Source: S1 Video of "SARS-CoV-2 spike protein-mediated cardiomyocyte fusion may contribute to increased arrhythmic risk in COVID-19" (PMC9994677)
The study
The authors transfect cardiomyocytes derived from human induced pluripotent stem cells (hiPSC-CMs) with a plasmid for the SARS-CoV-2 spike protein, and test what this does to cell morphology, electrical activity and calcium handling.

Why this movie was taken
It is the untransfected control for the calcium imaging; other movies show mock-transfected and spike-transfected cells. The living cells, on a glass-bottom dish, are loaded with the calcium indicator dye Fluo-4 (green, brighter when cytosolic calcium rises) and paced at 1 Hz by electrical field stimulation, at 37°C and 5% CO2. Single field, light microscope, 40X objective. The methods give 20 ms per frame for 20 s, which fits the 1000 frames of the file, so the true interval between different images is unsure (possibly about 40 ms). No clock or scale bar is printed.

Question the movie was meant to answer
How does calcium behave over time and across the field in untransfected cardiomyocytes during 1 Hz pacing?

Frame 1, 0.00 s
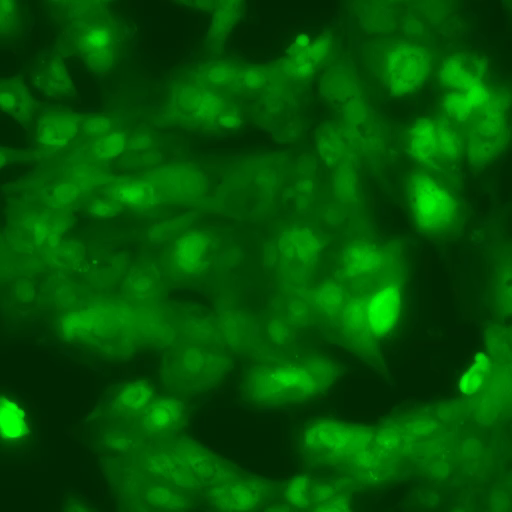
These hiPSC-derived cardiomyocytes form a patchy, interconnected sheet, with spread and elongated cells touching their neighbours around cell-free gaps. In such cells, each field pulse should depolarise the membrane and open L-type channels. The calcium that enters triggers further release from the sarcoplasmic reticulum through ryanodine receptors, and the rise drives contraction. SERCA and the sodium-calcium exchanger then clear the cytosol before the next beat. Gap junctions normally share excitation between neighbours, though field pacing can also excite many cells directly. This untransfected control tests whether healthy cells answer 1 Hz pacing with one uniform, synchronous transient per pulse and a full return to baseline.

Most of the sheet is now at a low to moderate Fluo-4 level, with no wavefront or cluster of flashing cells, which fits cells resting between beats, although one frame cannot exclude the tail of a transient. Many nuclei stand out as brighter ovals, since calcium and dye both enter the nucleus and the cell is thicker there. A few compact or blebbed cells are far brighter. They are probably rounded, overloaded with calcium or dying, but Fluo-4 is not ratiometric, so thickness or heavy dye loading could look the same. Whether they respond to pacing will help separate these possibilities.

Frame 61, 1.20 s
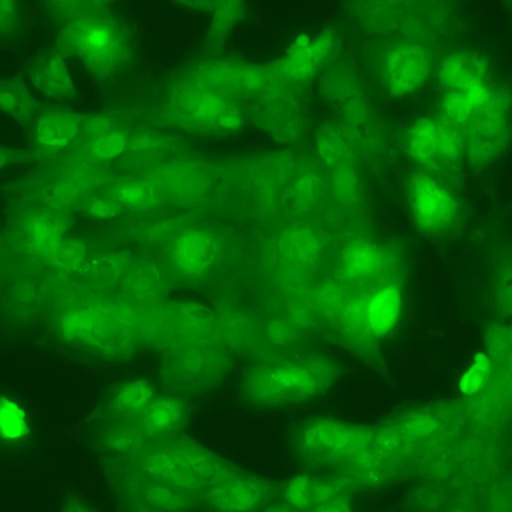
The coupled myocytes finish the tail of one calcium transient, complete a full one and start the next. Fluo-4 falls to a trough near 0.12 s, rises to half its height by 0.22 s, peaks near 0.50 s, is half-way down by 0.80 s and reaches its next trough near 1.12 s. At 1.20 s it is rising again, one second after the first rise, as expected if each 1 Hz pulse is captured. Half of the rise takes only 0.1 s, probably because release through ryanodine receptors is abrupt, while SERCA and the exchanger clear calcium over about 0.6 s.

The sheet brightens almost together, but not all cells start at once. The myocyte beside the upper gap and the far end of the lower sheet lead, and the cells around the bright oval body follow roughly 0.03-0.05 s later, about one image. That may be excitation spreading, or slower early release in the late cells.

Many nuclei now stand out less because the surrounding cytosol has brightened first. Nuclear calcium probably lags as it enters through pores, so their earlier prominence may partly reflect slow nuclear clearance. Small cell displacements with the rise fit contraction. The blebbed cell and the rounded cluster at the sheet's edge change little, so they are probably damaged, non-excitable or too bright to report a rise.

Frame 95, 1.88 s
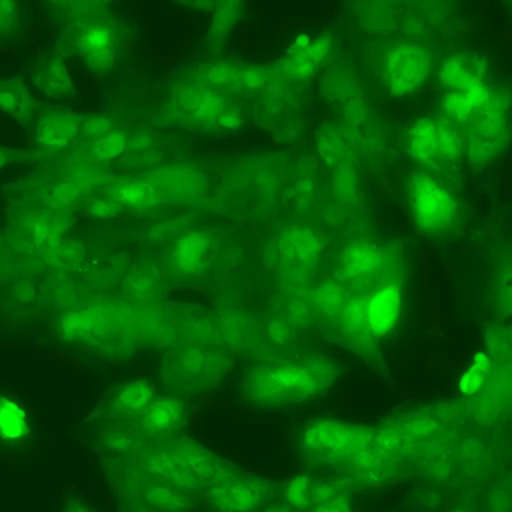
The paced myocytes repeat the transient almost exactly. Fluo-4 climbs across the sheet and lower strands to a peak near 1.50 s and is half-way down by 1.80 s, but at 1.88 s about a third of the rise still remains. Release timing is therefore reproducible, as expected if each 1 Hz pulse is captured, while SERCA and the sodium-calcium exchanger still have much of their clearing to do this late in the cycle.

As cytosolic calcium falls, many nuclei reappear as bright ovals, strengthening the case that nuclear calcium clears more slowly, although thickness still contributes. Myocytes bordering the cleft below the upper cell island shift slightly during the rise and return as calcium falls, as expected of contraction. The gap near the upper edge only looks more open at the peak because its banks brighten; its width hardly changes.

The very bright oval body at the sheet's edge also brightens and dims with the beat, so extreme brightness alone does not mean a dying cell; heavy dye loading or thickness may explain it. The blebbed cell beyond the gap still barely changes.

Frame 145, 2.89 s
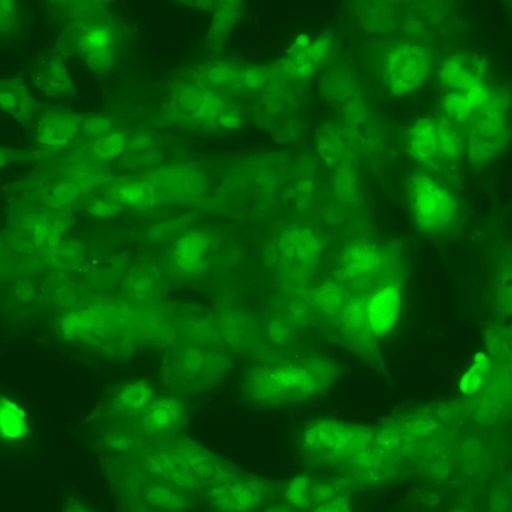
The paced myocytes complete a third calcium transient that closely matches the earlier ones, so beat-to-beat release looks stable, with no missed or extra beat and no alternans. Fluo-4 is lowest near 2.12 s, half risen by 2.22 s, highest near 2.51 s and half-way down by 2.81 s. At 2.89 s the cells look the same as one second earlier, with about a third of the rise still to be cleared.

Clearance fills most of the cycle, and cytosolic calcium reaches its minimum only just before the next release. SERCA and the exchanger probably set this pace; slow removal is common in immature hiPSC-derived cardiomyocytes.

The contraction is shorter than the calcium signal. Myocytes shift within about 0.1 s of the rise, move back while Fluo-4 is still high, and have largely returned when a third to a half of the signal remains. Myofilaments may relax before the dye empties, since Fluo-4 binds calcium tightly and can report a prolonged decay. The bright oval body pulses again; the blebbed cell still barely responds.

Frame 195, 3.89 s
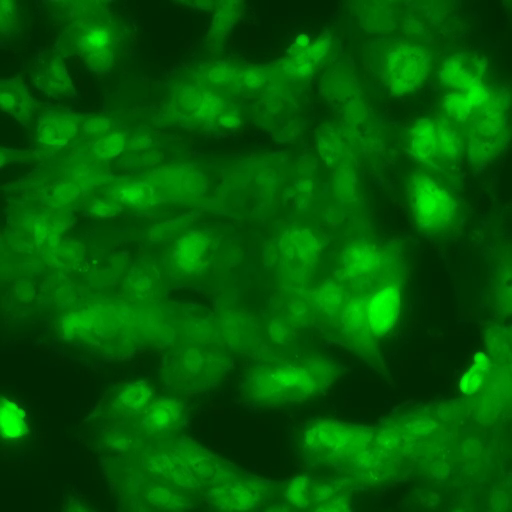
The paced myocytes complete a fourth transient with the same timing and almost the same size as before, so release and removal are probably balanced at this rate: what each release adds to the cytosol, SERCA and the exchanger clear before the next. Fluo-4 is lowest near 3.13 s, half risen by 3.23 s, highest near 3.51 s and back to a late-decay level by 3.89 s, with no missed beat or stepwise baseline rise.

Movement starts almost with the calcium rise. Myocytes at the edge of the upper cleft have already made more than half of their shift by 3.23 s, so troponin binding and crossbridge cycling add no more than about one image of delay here.

Synchrony does not extend to every cell. Beside the strongly pulsing oval body, a compact bright cell across the gap rises by only 5-10% of its brightness, against about 70% in the central sheet. It may be poorly excitable, calcium-loaded or a non-myocyte; brightness alone cannot tell.

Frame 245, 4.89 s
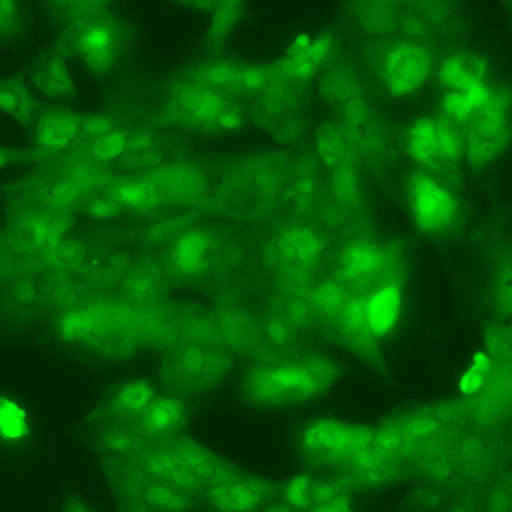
The paced myocytes complete a fifth transient with no missed beat, extra beat or alternans. Fluo-4 is lowest near 4.13 s, half risen across the sheet and lower strands by 4.23 s, highest near 4.51 s and in late decay by 4.89 s, at the level of one second earlier. Release and removal therefore still look balanced.

The bright oval body follows the beat in step with the tapered cell beside it. Its long bright phase through 4.55-4.73 s is not evidence of slow calcium, because most of it reaches the recording's ceiling near the peak and its true height is cut off; its rim, which stays below the ceiling, rises and fades with the neighbouring cytosol. It is probably a thick or heavily dye-loaded cell or nucleus, and its kinetics cannot be read beyond that.

The tapered cell brightens without obvious shortening. Adhesion or sparse myofibrils could limit movement there.

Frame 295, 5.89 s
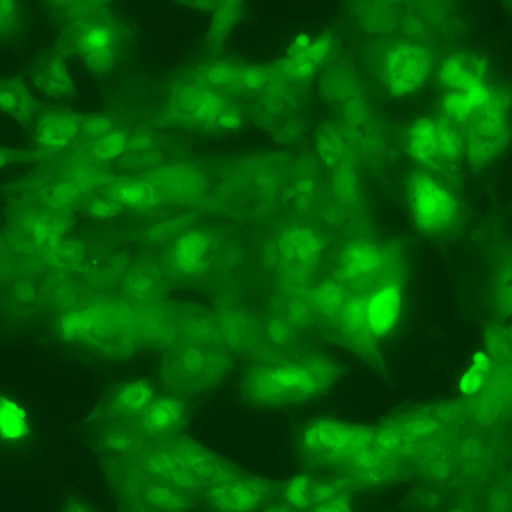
The paced myocytes complete a sixth transient that matches the earlier ones. Fluo-4 is lowest near 5.13 s, half risen by 5.23 s, highest near 5.51 s and back in late decay at 5.89 s. The cells look almost as they did one second earlier, so calcium is not accumulating. The transient is only about 1% smaller than the first, which fits slight dye bleaching or loss.

Near the peak, a nucleus in the central sheet looks like a disc barely brighter than its cytosol. Thickness alone would not remove its contrast within a beat, which supports delayed calcium entry into nuclei. In other work on human stem-cell-derived ventricular cardiomyocytes, nuclear calcium likewise rises and decays more slowly than cytosolic calcium, as it diffuses in from the cytosol (PMC6466844). The compact cell across the cell-free gap barely brightens but shifts slightly near the peak. Contracting neighbours may be pulling it, though a weak contraction of its own is possible.

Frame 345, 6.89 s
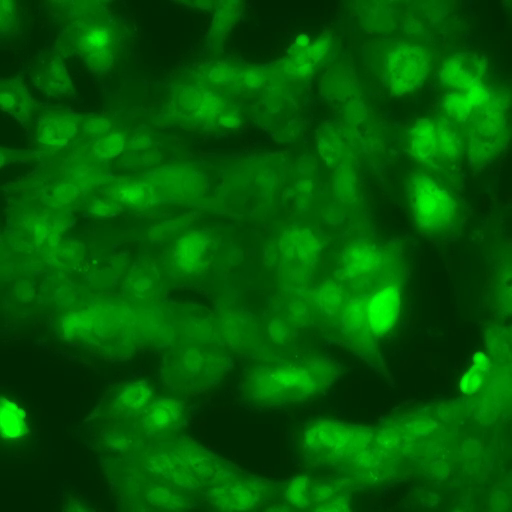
The paced myocytes complete a seventh transient on the same schedule, so the untransfected sheet still appears to capture each pulse, and release and removal remain balanced. Fluo-4 is lowest near 6.13 s, half risen across the sheet by 6.23 s, highest near 6.51 s and in late decay by 6.89 s, as it was one second earlier. There is no missed beat or alternans.

Neighbouring regions differ slightly in the upstroke. By 6.23 s the irregular bright area has made almost half of its rise, while the tapered cell beside the oval body has made about a third. The difference is only some 0.05 s at half-height, so it could reflect slightly later excitation or a slower early release rather than a separate rhythm. The oval body rises with the tapered cell.

Part of the "cell-free" gap beside the compact cell is probably covered by a very thin cell: a faint, sharp-edged area there brightens by about 15% around peak calcium, clearly more than the open gap beside it. Scattered light from neighbours could contribute.

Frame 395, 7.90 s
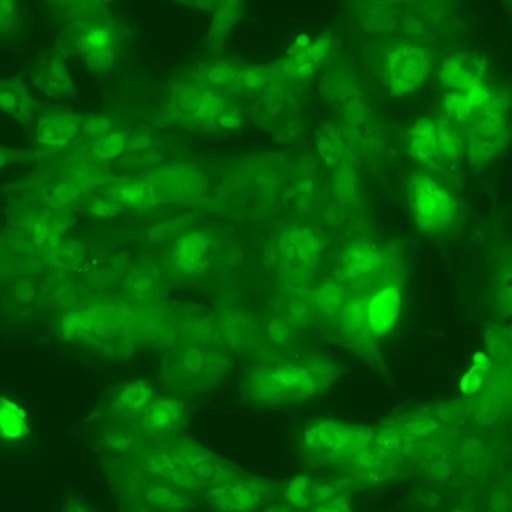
The paced myocytes complete an eighth transient without a missed beat, extra beat or alternans. Fluo-4 is lowest near 7.13 s, half risen by 7.23 s, highest near 7.51 s and in late decay by 7.90 s, at the level of one second earlier. Release and removal therefore still look balanced.

The start of the rise again runs in the same order: the myocyte beside the upper gap and the far end of the lower sheet lead, and the cells around the tapered cell and the spindle-shaped cell below it come last, within about 0.06 s. Normal conduction at centimetres per second would cross a field this small in much less time, so the stagger more likely reflects slow conduction through poorly coupled cells or a slower early release in the late ones. Direct field capture of many cells could coexist with either.

Near peak calcium, a small dark spot stands out inside a cell above the oval body, because the cytosol around it brightens and the spot does not. It is probably a vacuole or lipid droplet that excludes the dye, although a small gap between cells is possible.

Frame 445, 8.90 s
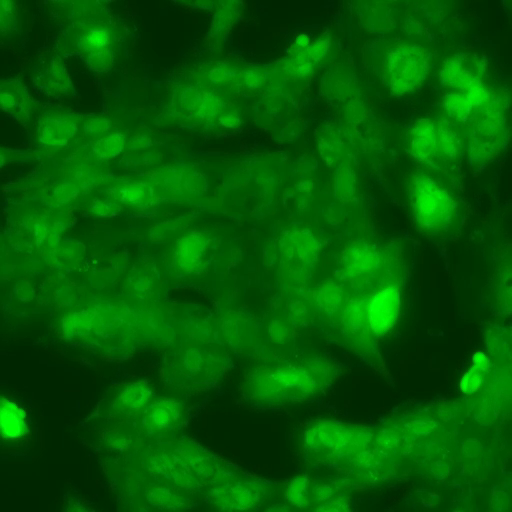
The paced myocytes complete a ninth transient that repeats the earlier ones, so each pulse still appears captured and calcium release and removal remain balanced. Fluo-4 is lowest near 8.14 s, half risen across the sheet and lower strands by 8.24 s, highest near 8.52 s and in late decay by 8.90 s, close to its level one second earlier. No extra release or local wave appears during the decay, so there is no visible sign of sarcoplasmic reticulum overload, although brief sparks would probably escape this imaging.

A round, probable nucleus above the irregular bright area is about 15% brighter than its cytosol at the trough, loses roughly half of that contrast during the upstroke and regains it as calcium falls. This change within one beat again fits delayed nuclear calcium. A dark crescent along its edge stands out near the peak, probably perinuclear organelles that hold less free dye.

The dark spot above the oval body remains recognisable through the beat, favouring a vacuole or droplet over a gap opened by contraction. The compact cell contains similar dark spots and still barely brightens; vacuolation could reflect stress, but does not prove it.

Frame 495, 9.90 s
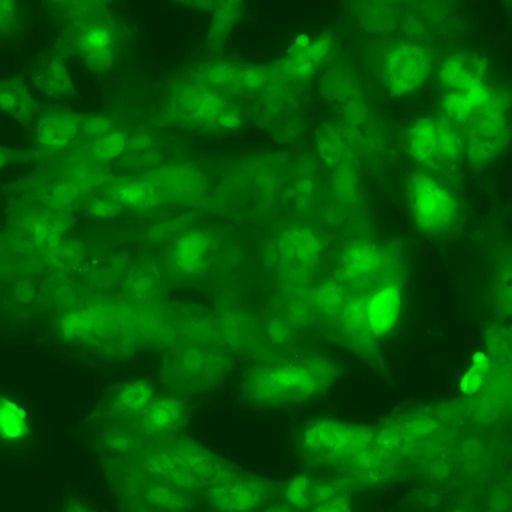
The paced myocytes complete a tenth transient with no missed beat, extra release or alternans. Fluo-4 is lowest near 9.14 s, half risen across the sheet and lower strands by 9.24 s, highest near 9.52 s and in late decay by 9.90 s, close to its level one second earlier. Over ten beats the trough has not risen, so calcium is not accumulating. The transient has shrunk by about 3%, smoothly from beat to beat, which fits slow dye bleaching or loss better than failing release, though a small fall in release is possible.

The compact cell acts as an internal control: it stays below the recording's ceiling and changes by only 5-10% while excitable neighbours rise by half or more. Lamp flicker would have brightened it in proportion too, so the rhythm comes from the myocytes. The blebbed cell is less useful, because much of it is saturated.

Slow removal need not reflect SERCA and the exchanger alone. Fluo-4 binds calcium with high affinity, so it buffers the cytosol and can prolong the apparent decay. Without calibration, the trough marks the lowest dye signal, not a measured resting calcium concentration.

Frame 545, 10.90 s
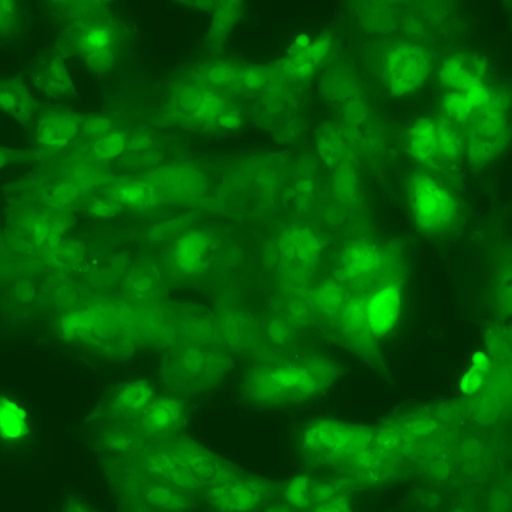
The paced myocytes complete an eleventh transient with no missed beat, extra release or alternans. Fluo-4 is lowest near 10.14 s, half risen by 10.24 s, highest near 10.52 s and in late decay by 10.90 s, almost as it was one second earlier. Release and removal therefore still look balanced.

The rise has two phases. Half of it takes about 0.1 s, and the rest climbs more slowly over nearly 0.3 s. In other work, hiPSC-cardiomyocytes lack T-tubules, and calcium released near the surface appears to spread inward rather than being triggered throughout the cell at once (PMC10060306). That probably shapes the slow second phase here, as could dye buffering, but the cell interior is not resolved well enough to show it.

The lower strands beat with the central sheet despite the gap between them, yet their own timing varies: the far end of the lower sheet is among the first to rise, while a stretch beside the gap is among the last, by about 0.06 s. Direct excitation by the field would explain the shared beat, although links outside the view or through very thin cells remain possible.

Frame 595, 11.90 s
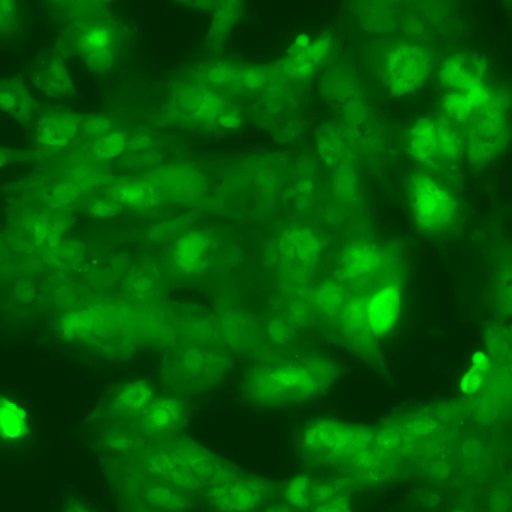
The paced myocytes complete a twelfth transient with no missed beat, extra release or alternans. Fluo-4 is lowest near 11.14 s, half risen across the sheet and lower strands by 11.24 s, highest near 11.52 s and in late decay by 11.90 s, at the same stage as one second earlier. The cells are very slightly dimmer than in the early beats, as expected from slow dye bleaching or loss.

Capture remains an inference, since no pulse marker is shown and hiPSC-cardiomyocytes often beat spontaneously. Twelve beats at an almost exact 1.0 s interval, shared by apparently separated strands, nevertheless favour the external pacing. It probably overrides any slower intrinsic rhythm, as no spontaneous transient appears between beats.

The oval body is still intense at 11.74 s while the irregular area beside it fades. Because its peak exceeds what the recording can display, this looks longer than it is and does not show slower calcium removal.

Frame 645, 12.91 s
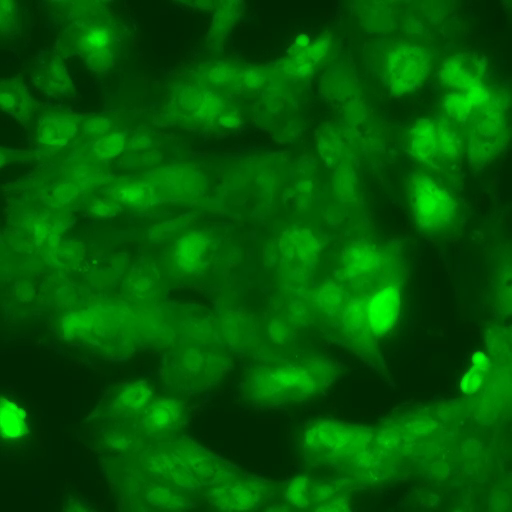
The paced myocytes complete a thirteenth transient with no missed beat, extra release or alternans. Fluo-4 is lowest near 12.14 s, half risen by 12.25 s, highest near 12.52 s and in late decay by 12.91 s. Each beat probably still recycles most of its calcium through the sarcoplasmic reticulum, with the exchanger removing about what entered through L-type channels.

Both the late-decay level and the peak have drifted down slightly, the size of the transient by about 4% since the first beat, while the timing is unchanged. The compact cell, which hardly pulses, has dimmed by a few percent too. A fading dye therefore explains the drift better than weakening release.

The tapered cell again brightens with almost no displacement, unlike myocytes beside the upper cleft, which shift during the rise and return while Fluo-4 is still falling. This suggests weak local shortening or firm anchorage.

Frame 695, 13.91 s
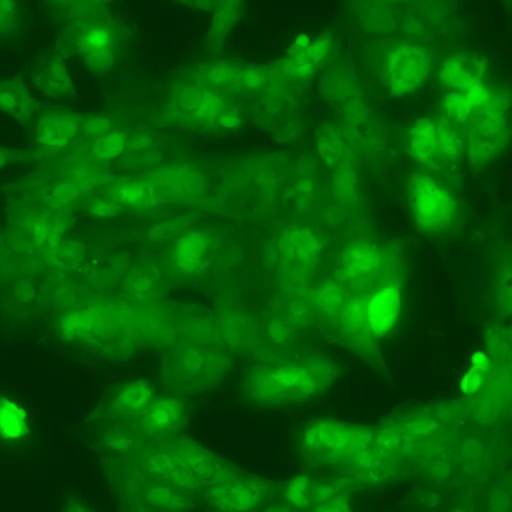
The paced myocytes complete a fourteenth transient with no missed beat, extra release or alternans, so release and removal still look balanced. Fluo-4 is lowest near 13.15 s, half risen by 13.25 s, highest near 13.53 s and in late decay by 13.91 s.

The beats keep an interval of 1.00 s with almost no jitter, so each interval ends at the same stage of the decay. The slight dimming from beat to beat is therefore a real, slow loss of Fluo-4 signal, probably bleaching or leakage.

The probable nucleus above the irregular bright area again loses contrast as its cytosol brightens and stands out once more by 13.75 s. The change recurs in the same place, as expected if calcium crosses nuclear pores with a delay.

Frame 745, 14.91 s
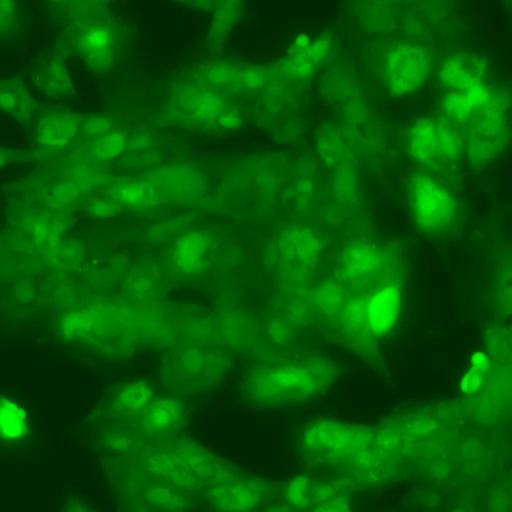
The paced myocytes complete a fifteenth transient with no missed beat, extra release or alternans, so the sheet stays near steady state. Fluo-4 is lowest near 14.15 s, half risen by 14.25 s, highest near 14.52 s and in late decay by 14.91 s, close to its level one second earlier. Such repeatability suggests that the sarcoplasmic reticulum reloads, and its release channels recover, to about the same extent before each pulse, though neither is measured here.

The faint area beyond the compact cell brightens again near the peak and keeps a sharp curved border. Light scattered from neighbours should have no such edge, so a very thin cell following the beat is more likely. Its rise is among the slowest in the field. The compact cell itself again changes little.

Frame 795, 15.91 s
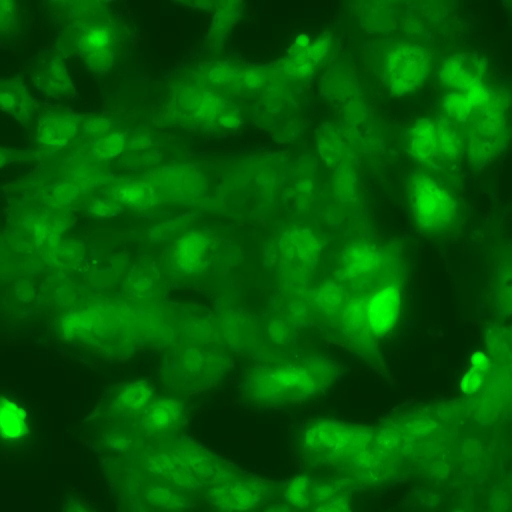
The paced myocytes complete a sixteenth transient with no missed beat, extra release or alternans, so calcium release and removal stay balanced. Fluo-4 is lowest near 15.15 s, half risen by 15.25 s, highest near 15.53 s and in late decay by 15.91 s, close to its level one second earlier.

The two-lobed rounded cell at the edge of the lower sheet rises by less than a fifth of its own brightness, about the same amount of light as the sheet around it adds, so even this small pulse may come from myocytes beneath it. Its lower lobe stays below saturation, so saturation cannot explain the weak response there. Its upper lobe is now rounder and brighter than at the start. It is more likely a damaged, non-excitable or non-myocyte cell. In other work, injured heart cells with high calcium uncouple from their neighbours, which is called healing over (PMC7014422). Such isolation could explain why the adjacent myocytes are undisturbed, but coupling is not measured here, and this cell may simply lie on top of the sheet.

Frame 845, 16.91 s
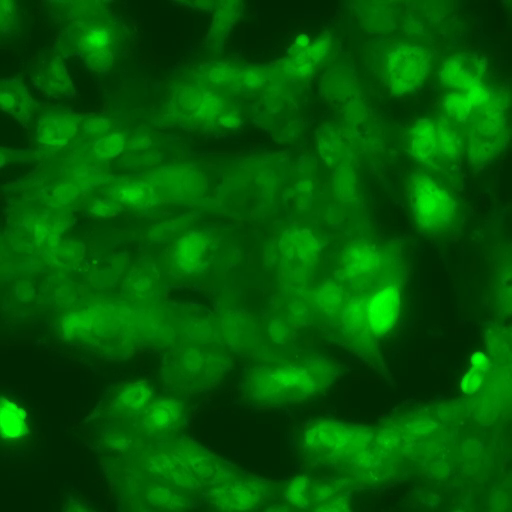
The paced myocytes complete a seventeenth transient with no missed beat, extra release or alternans, so the steady state holds. Fluo-4 is lowest near 16.15 s, half risen by 16.25 s, highest near 16.53 s and in late decay by 16.91 s, close to its level one second earlier.

This beat helps place the nuclear delay in time. A round, probable nucleus just inward of the oval body is about 20% brighter than its surroundings at the trough, has lost half of that contrast by 16.25 s, nearly merges with its cytosol around 16.35-16.45 s and stands out again only as calcium falls. Its rise runs about 0.04 s behind the cytosol and its fall about 0.08 s behind, plausible for diffusion through nuclear pores. Overlying cytosol blurs the estimate, so the true delay may be longer.

The tapered cell's process brightens along with its body, with no resolved spread toward the tip, where the change fades into scattered light. Release sites along its length are likely, but fast diffusion could look similar at this sampling.

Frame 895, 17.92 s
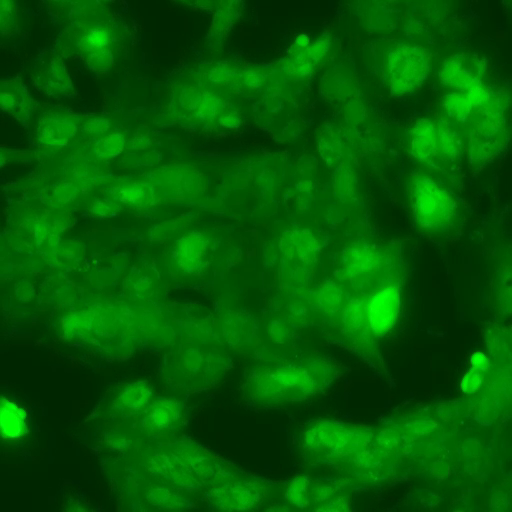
The paced myocytes complete an eighteenth transient with no missed beat, extra release or alternans, so calcium release and removal still look balanced. Fluo-4 is lowest near 17.15 s, half risen by 17.26 s, highest near 17.53 s and in late decay by 17.92 s, close to its level one second earlier. The transient is now about 5% smaller than the first with unchanged timing, as expected from a slowly fading dye.

One myocyte in the lower strand shows faint parallel streaks in its cytosol, clearest in late decay and still recognisable at the peak. These are probably rows of myofibrils or mitochondria that take up less free dye, which would suggest some internal alignment. Fluo-4 does not label either structure, so the streaks cannot be read as sarcomeres or as a measure of maturity.

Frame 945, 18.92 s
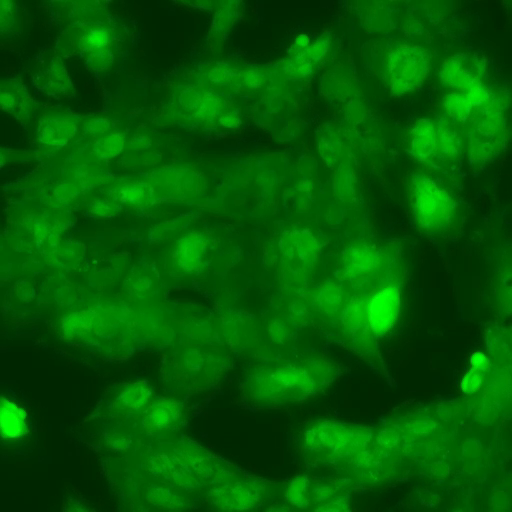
The paced myocytes complete a nineteenth transient with no missed beat, extra release or alternans, so calcium release and removal remain near steady state. Fluo-4 is lowest near 18.16 s, half risen by 18.26 s, highest near 18.53 s and in late decay by 18.92 s, close to its level one second earlier. Myocytes beside the upper cleft shift early in the rise and are moving back while Fluo-4 is still high, so contraction remains coupled to release but is shorter than the dye signal. The compact cell and the two-lobed rounded cell change little.

The parallel streaks in the lower-strand myocyte return in the same place and with the same contrast at 18.92 s. Fixed rows of myofibrils or mitochondria would do this, which supports some internal alignment, although the structures themselves remain unlabelled.

